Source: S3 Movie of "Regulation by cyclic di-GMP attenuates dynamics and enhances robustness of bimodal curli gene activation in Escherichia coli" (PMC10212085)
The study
Curli fibres are a major part of the E. coli biofilm matrix. The authors follow a reporter for the curli operon csgBAC in single cells and test the role of enzymes that make (DgcE, DgcM) or break down (PdeH, PdeR) the second messenger c-di-GMP.

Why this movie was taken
It compares wild type (left, "WT") with a strain lacking all four enzymes (right, "pdeH dgcE pdeR dgcM knockout"). Cells from overnight cultures were loaded into a mother machine, a microfluidic chip with narrow dead-end traps open to a supply channel, and kept at 30°C. They received fresh tryptone broth for 4 h, then medium pre-conditioned by a batch culture. Green is stable GFP, a transcriptional reporter of csgBAC; cells without GFP signal are not visible. Images were acquired every 10 min; this file has only a few frames. The printed clock runs from -4 to 21 hours; 0 should be the medium switch. No scale bar; traps are about 1 µm wide.

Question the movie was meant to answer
How does csgBAC reporter fluorescence in individual cells change over time, and does it differ between the strains?

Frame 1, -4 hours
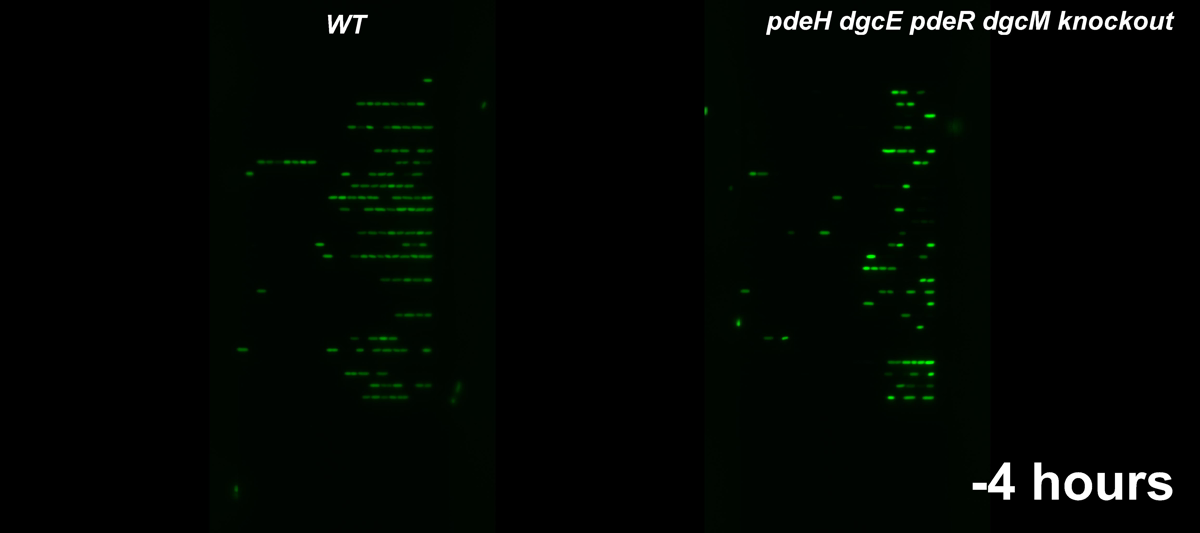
Each narrow trap holds a single file of E. coli fed by diffusion from the supply channel, so lineages can be followed while the medium sets their physiology. From other work, as nutrients run out and growth slows, the stationary-phase sigma factor RpoS and the regulator MlrA switch on csgD, and CsgD activates csgBAC, which encodes the curli subunits. c-di-GMP feeds in here: DgcE makes it and PdeH degrades it, while PdeR restrains DgcM and MlrA until c-di-GMP rises and relieves that block. Removing all four enzymes tests whether this control is needed for activation itself, or mainly for how and when cells respond.

The cells have only just left overnight culture, so the GFP they carry was probably made there. Because it is stable, it records past csgBAC transcription and should fall mainly by dilution as cells grow. Wild-type cells form runs of fairly uniform, moderate signal, whereas knockout cells range from very bright to barely detectable, even within one trap. So csgBAC can be expressed without these enzymes, but apparently less evenly. Gaps may be reporter-off cells or empty space, so the fraction of active cells cannot be read here.

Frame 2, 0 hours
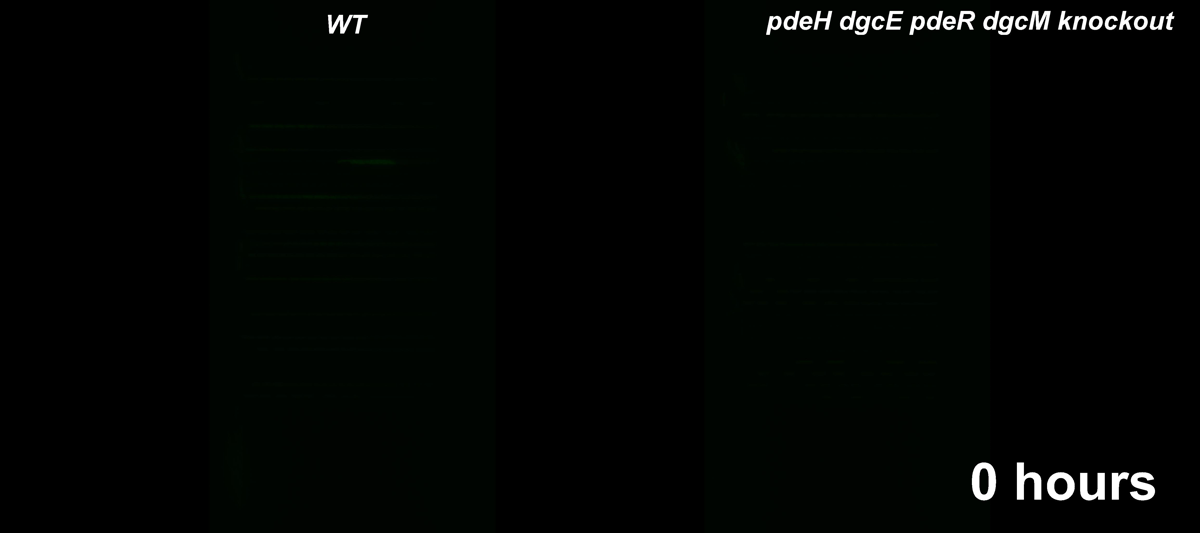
Fresh broth has brought both strains out of stationary phase, and growth has almost erased their inherited csgBAC reporter. Four hours earlier, bright cells sat mostly toward the closed ends. Now many traps hold only a very faint trace, and in several it runs nearly from the closed end to the supply channel, as expected if dividing cells have filled the file and pushed surplus progeny out. Because this GFP is stable, the fall probably reflects dilution over several divisions with little new synthesis, plausibly because RpoS and CsgD are low in fast-growing cells. Bleaching could contribute, but would not explain the filling.

The knockout dims as fully as wild type, so these four enzymes are not needed to keep csgBAC low during growth. A few wild-type stretches remain slightly brighter, perhaps lineages that resumed growth late or still express a little. With the signal reset, any later rise should report new transcription.

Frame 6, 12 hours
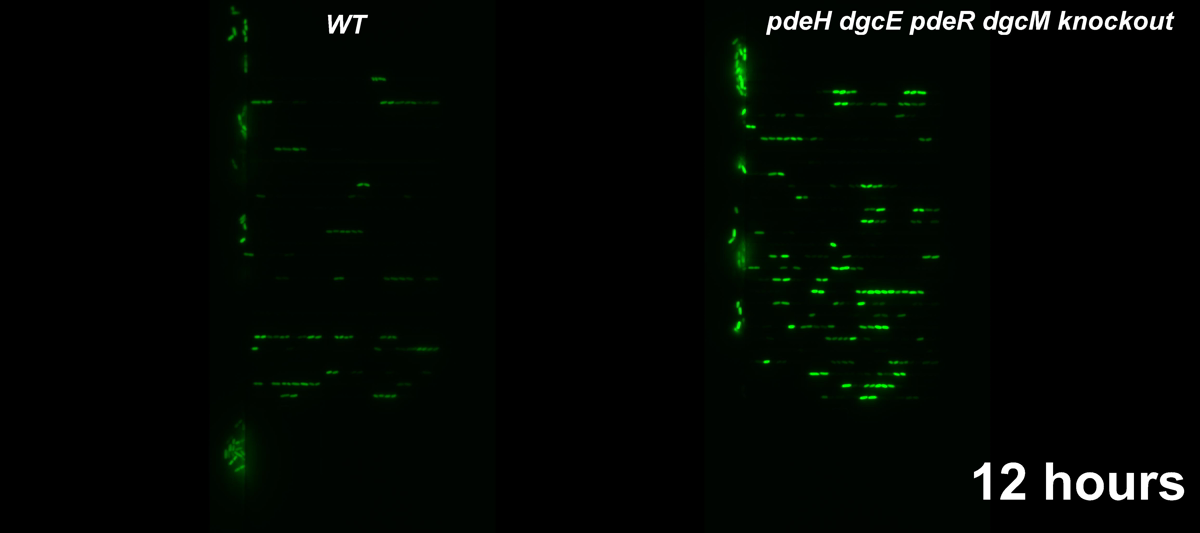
Pre-conditioned medium has switched csgBAC on in both strains, but gradually and only in some cells. At 3 h almost all cells still lack new reporter, and the brightest wild-type residue stretches about 1.5-fold while losing little total signal, so its cells are still growing and diluting old GFP. By 6 h isolated cells light up, in about four wild-type and twenty knockout groups; by 9 h both strains have many. Slowed growth probably raised RpoS and, with MlrA, CsgD. The knockout's response shows these enzymes are not required for activation: without PdeR, MlrA is probably free of its block, although it also lacks its co-activator DgcM (PMC5052742).

By 12 h bright cells sit beside dim or undetectable stretches in the same trap, with no consistent bias toward the open end, so a nutrient gradient alone does not explain who responds. Many traps looked nearly filled earlier, so the gaps probably hold reporter-off cells. Single cells or pairs at 6 and 9 h become pairs and longer runs, suggesting relatives inherit a shared state or switch on together.

Knockout positives fill about twice the trap length of wild type (21% against 10%) and range more widely, with the brightest cells far above any wild-type cell. In this pair of fields, c-di-GMP control may therefore both delay activation and even out expression among responders.

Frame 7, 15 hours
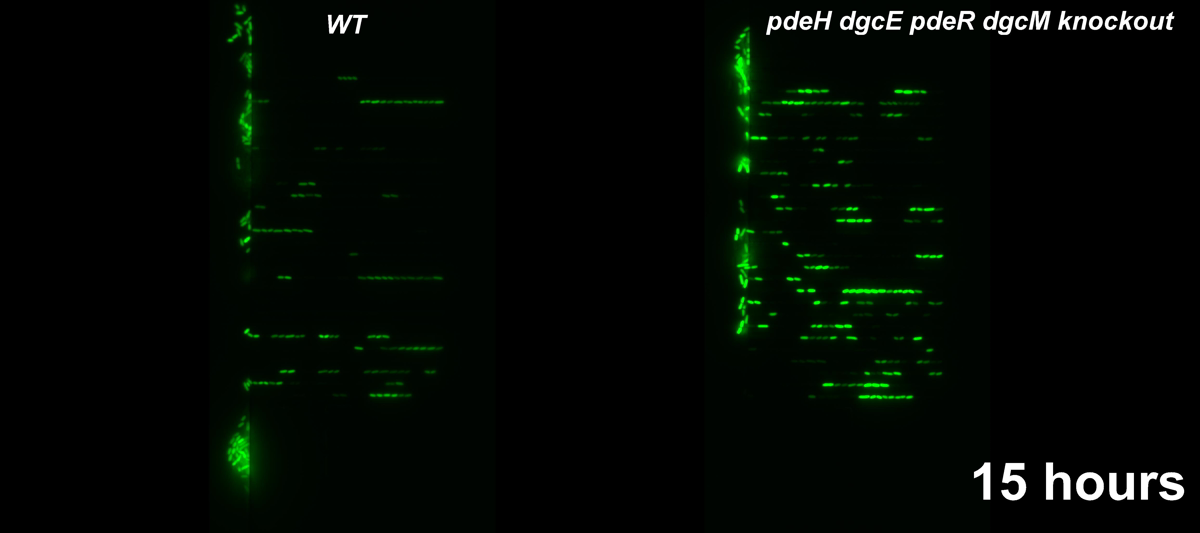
Cells in both strains are still growing slowly, and the csgBAC-on state is passed to daughters in most lineages. Wild-type reporter-positive runs lengthen about 1.4- to 1.7-fold in 3 h, and a knockout pair at a closed end has apparently become four shorter cells. The signal in most of these runs holds or rises despite dilution, so csgBAC must still be transcribed there.

Not every lineage keeps making reporter. Two isolated wild-type groups lengthen by about a third and dim to match, with total signal unchanged or slightly lower, as does a knockout group nearer the channel; this is what stable GFP does once its promoter falls silent.

Reporter-off cells are alive too. Both wild-type groups have been carried toward the open end with only dark space behind them, best explained by unlabelled cells growing and pushing. This strengthens the earlier reading of the gaps. On and off lineages thus grow side by side, which fits a bistable switch. The knockout shows the same split, so PdeR and DgcM are not its only source; elsewhere their joint loss also leaves curli expression bimodal (PMC12713406).

Activation is also unsynchronised: some faint knockout cells have caught up with brighter neighbours, and new positives appear in both strains. Part of the knockout's unevenness may therefore be timing, though its wider brightness range persists. Bright cells lining the supply channel have increased, probably including expelled progeny, so counting positives within traps misses some responders.

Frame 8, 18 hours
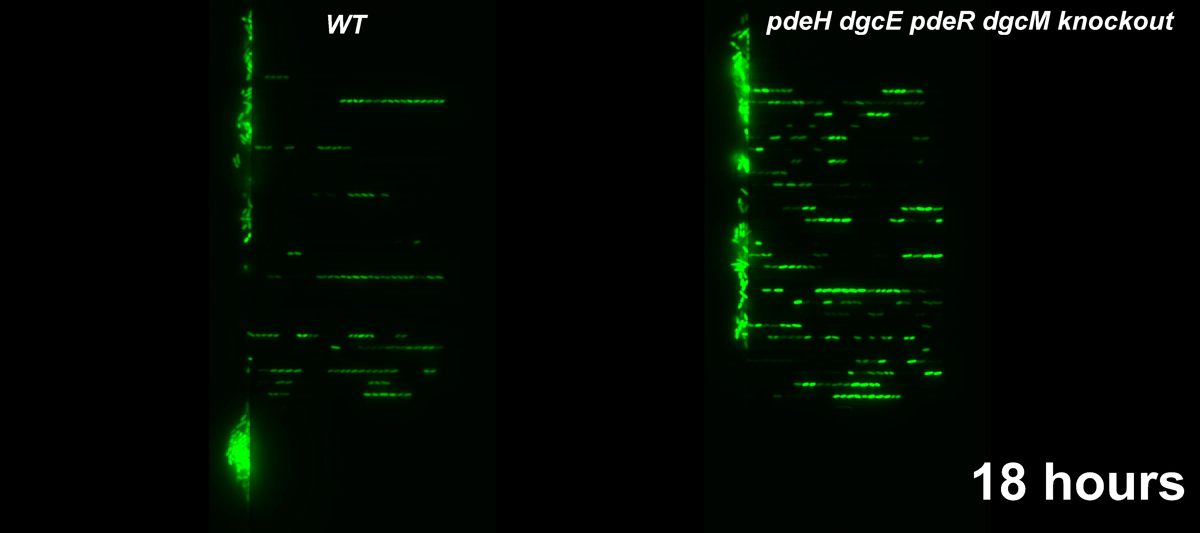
Growth is now reshuffling which csgBAC-on lineages stay in the traps, while the state itself remains mostly heritable. Wild-type runs anchored at the closed ends lengthen by about a quarter to a half; two of them brighten by roughly 40% or more as they do so and a third dims only slightly, so they must still be making GFP. On-cells nearer the channel drift outward: a wild-type run of at least seven beside its opening disappears all at once, as do several knockout pairs. Expulsion explains this better than shut-off, because stable GFP would fade only gradually with this slow growth.

Switching on also continues, with faint cells appearing in previously dark knockout stretches and a few in wild type.

In the knockout, a faint pair near a closed end brightens, while cells in another trap become dimmer as their files lengthen, so there synthesis has probably fallen below dilution. Its unevenness therefore probably reflects fluctuating output as well as staggered onset. Such fading is not confined to the knockout: the isolated wild-type group of four that was already dimming stretches by another fifth and dims by about as much, with its total signal unchanged, so it still makes little or no new reporter. The long wild-type runs look steadier than most knockout groups, consistent with c-di-GMP control limiting variation, but lineages stop expressing in both strains.

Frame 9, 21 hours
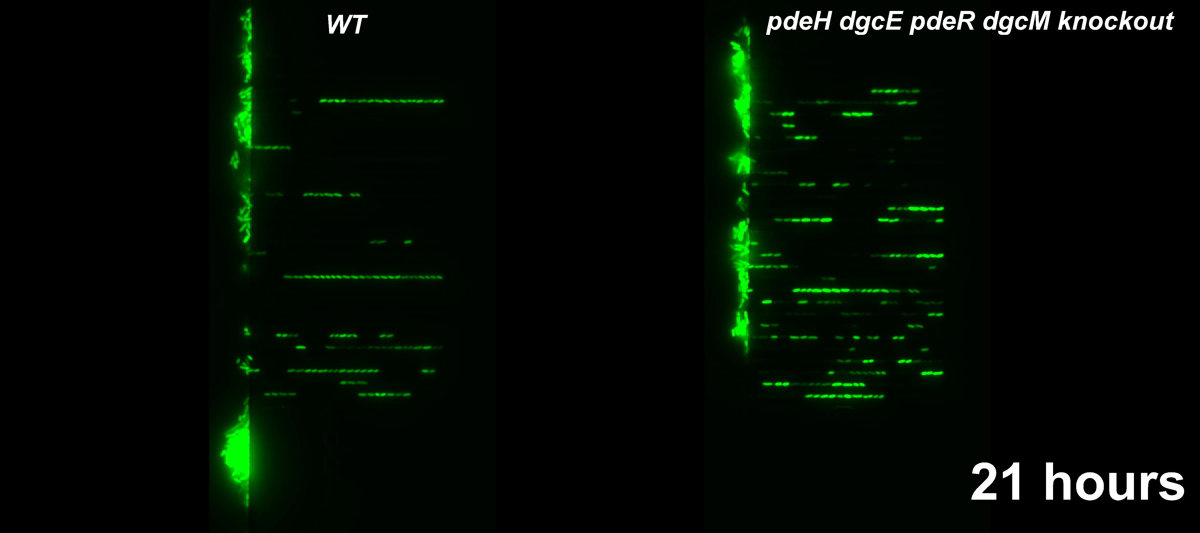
Continued slow growth in the conditioned medium keeps csgBAC expression in flux: cells are still entering the on state, and some lineages have stopped making reporter. In the knockout, a pair at a closed end goes from near background to clearly bright in 3 h, and a new faint pair appears in another trap. A few wild-type cells also brighten.

The on state looks heritable but only metastable. Two long wild-type runs extend about a fifth to a third; one keeps its brightness, so synthesis matches dilution, and the other brightens, so synthesis exceeds it. In contrast, a bright knockout run near a closed end lengthens slightly and dims, with no rise in total signal, as expected if csgBAC there is nearly silent. A wild-type pair nearing the channel is harder to read: the pair now at the opening is of similar length but holds only about a third of the signal. Shut-off should leave the total of a stable GFP unchanged, so the bright pair was probably expelled and a weaker one has taken its place. Another knockout closed-end run lengthens about 1.7-fold, but its dim outer members could be diluting or newly activated.

Expulsion continues, removing a wild-type run of four and a bright knockout trio. In two wild-type traps, the dark file behind on-cells expands by roughly half, outpacing most on-runs. Curli-positive cells may therefore grow more slowly, though knockout files do not show this consistently.

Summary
*E. coli* couples csgBAC, the curli operon, to nutrient state: in other work, slowing growth raises RpoS, which with MlrA activates csgD, and CsgD activates csgBAC (PMC5052742). At -4 h, both strains carry reporter, probably inherited from overnight culture. By 0 h, growth in fresh broth has diluted it almost completely. In conditioned medium almost no new reporter is made by 3 h. Scattered cells switch on by 6 h, more of them in the knockout, and both strains have many positives by 9 h. At 12 h these sit beside dark stretches that in several traps expand and so contain living reporter-off cells.

From 12 to 21 h, cells still grow slowly. Between 15 and 21 h one wild-type run anchored at a closed end lengthens about 1.5-fold and brightens by a similar factor, so its total signal roughly doubles. Because dilution should dim stable GFP, csgBAC must remain active there, and relatives share the on state. Other lineages switch on late. A few in both strains dim as they lengthen with no rise in total signal, as expected when synthesis stops, and growth expels many into the channel. The knockout also resets and reactivates, but earlier and with more variable brightness in this field, so these four enzymes are dispensable for both steps. Their c-di-GMP control probably steadies the response.

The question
The movie answers this partly. In both strains, fluorescence falls to near background by 0 h, stays there at 3 h, then returns in a subset of cells from 6 h, with most runs of related cells staying on and others changing. At 6 h about four wild-type and twenty knockout groups are detectable; at 12 h positives fill about 10% and 21% of trap length. The strains also differ in evenness: brightness varies by about half its mean among wild-type positives and two thirds in the knockout from 12 to 21 h, and this is a minimum because the brightest knockout cells reach the display limit.

Number and timing are less secure. In the companion movies, another wild-type field switches on in many more cells, and earlier, than the wild type here, so those differences may partly reflect the run or field. There, loss of dgcM alone leaves few positives and loss of dgcE fewer than wild type, whereas loss of pdeR leaves many. This fits PdeR acting as a brake that DgcE and DgcM help overcome. Reporter-off cells cannot be counted and each strain is shown in one field, so fractions and switching rates remain unresolved.

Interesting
1. Reporter-positive cells accumulate along the supply channel, and a wild-type clump beyond the traps enlarges between two- and threefold in bright area from 15 to 21 h. Curli may hold expelled cells there despite flow. Confidence is low to moderate, since brightening and growth in sheltered spots could suffice. Compare a curli-subunit deletion, with a constitutive second fluorophore showing all cells.

2. Curli expression may slow growth, but not uniformly. From 15 to 21 h, dark files behind on-cells expand nearly twofold in one wild-type and one knockout trap, while the on-runs ahead extend 1.4- to 1.5-fold. In another knockout trap both extend about 1.5-fold. Another wild-type dark end barely changes while its on-run lengthens, so it may be empty or hold non-growing cells. Confidence is low. Measure single-cell elongation with a constitutive marker, with and without csgBAC.

3. Past expression may not predict later activation. The wild-type trap with the brightest residual signal at 0 h only dilutes it over the next 6 h and shows no clear positives at 9 to 21 h. Broth growth may erase memory, or that lineage may have been expelled. Confidence is low; continuous lineage tracking through repeated medium switches would test it.

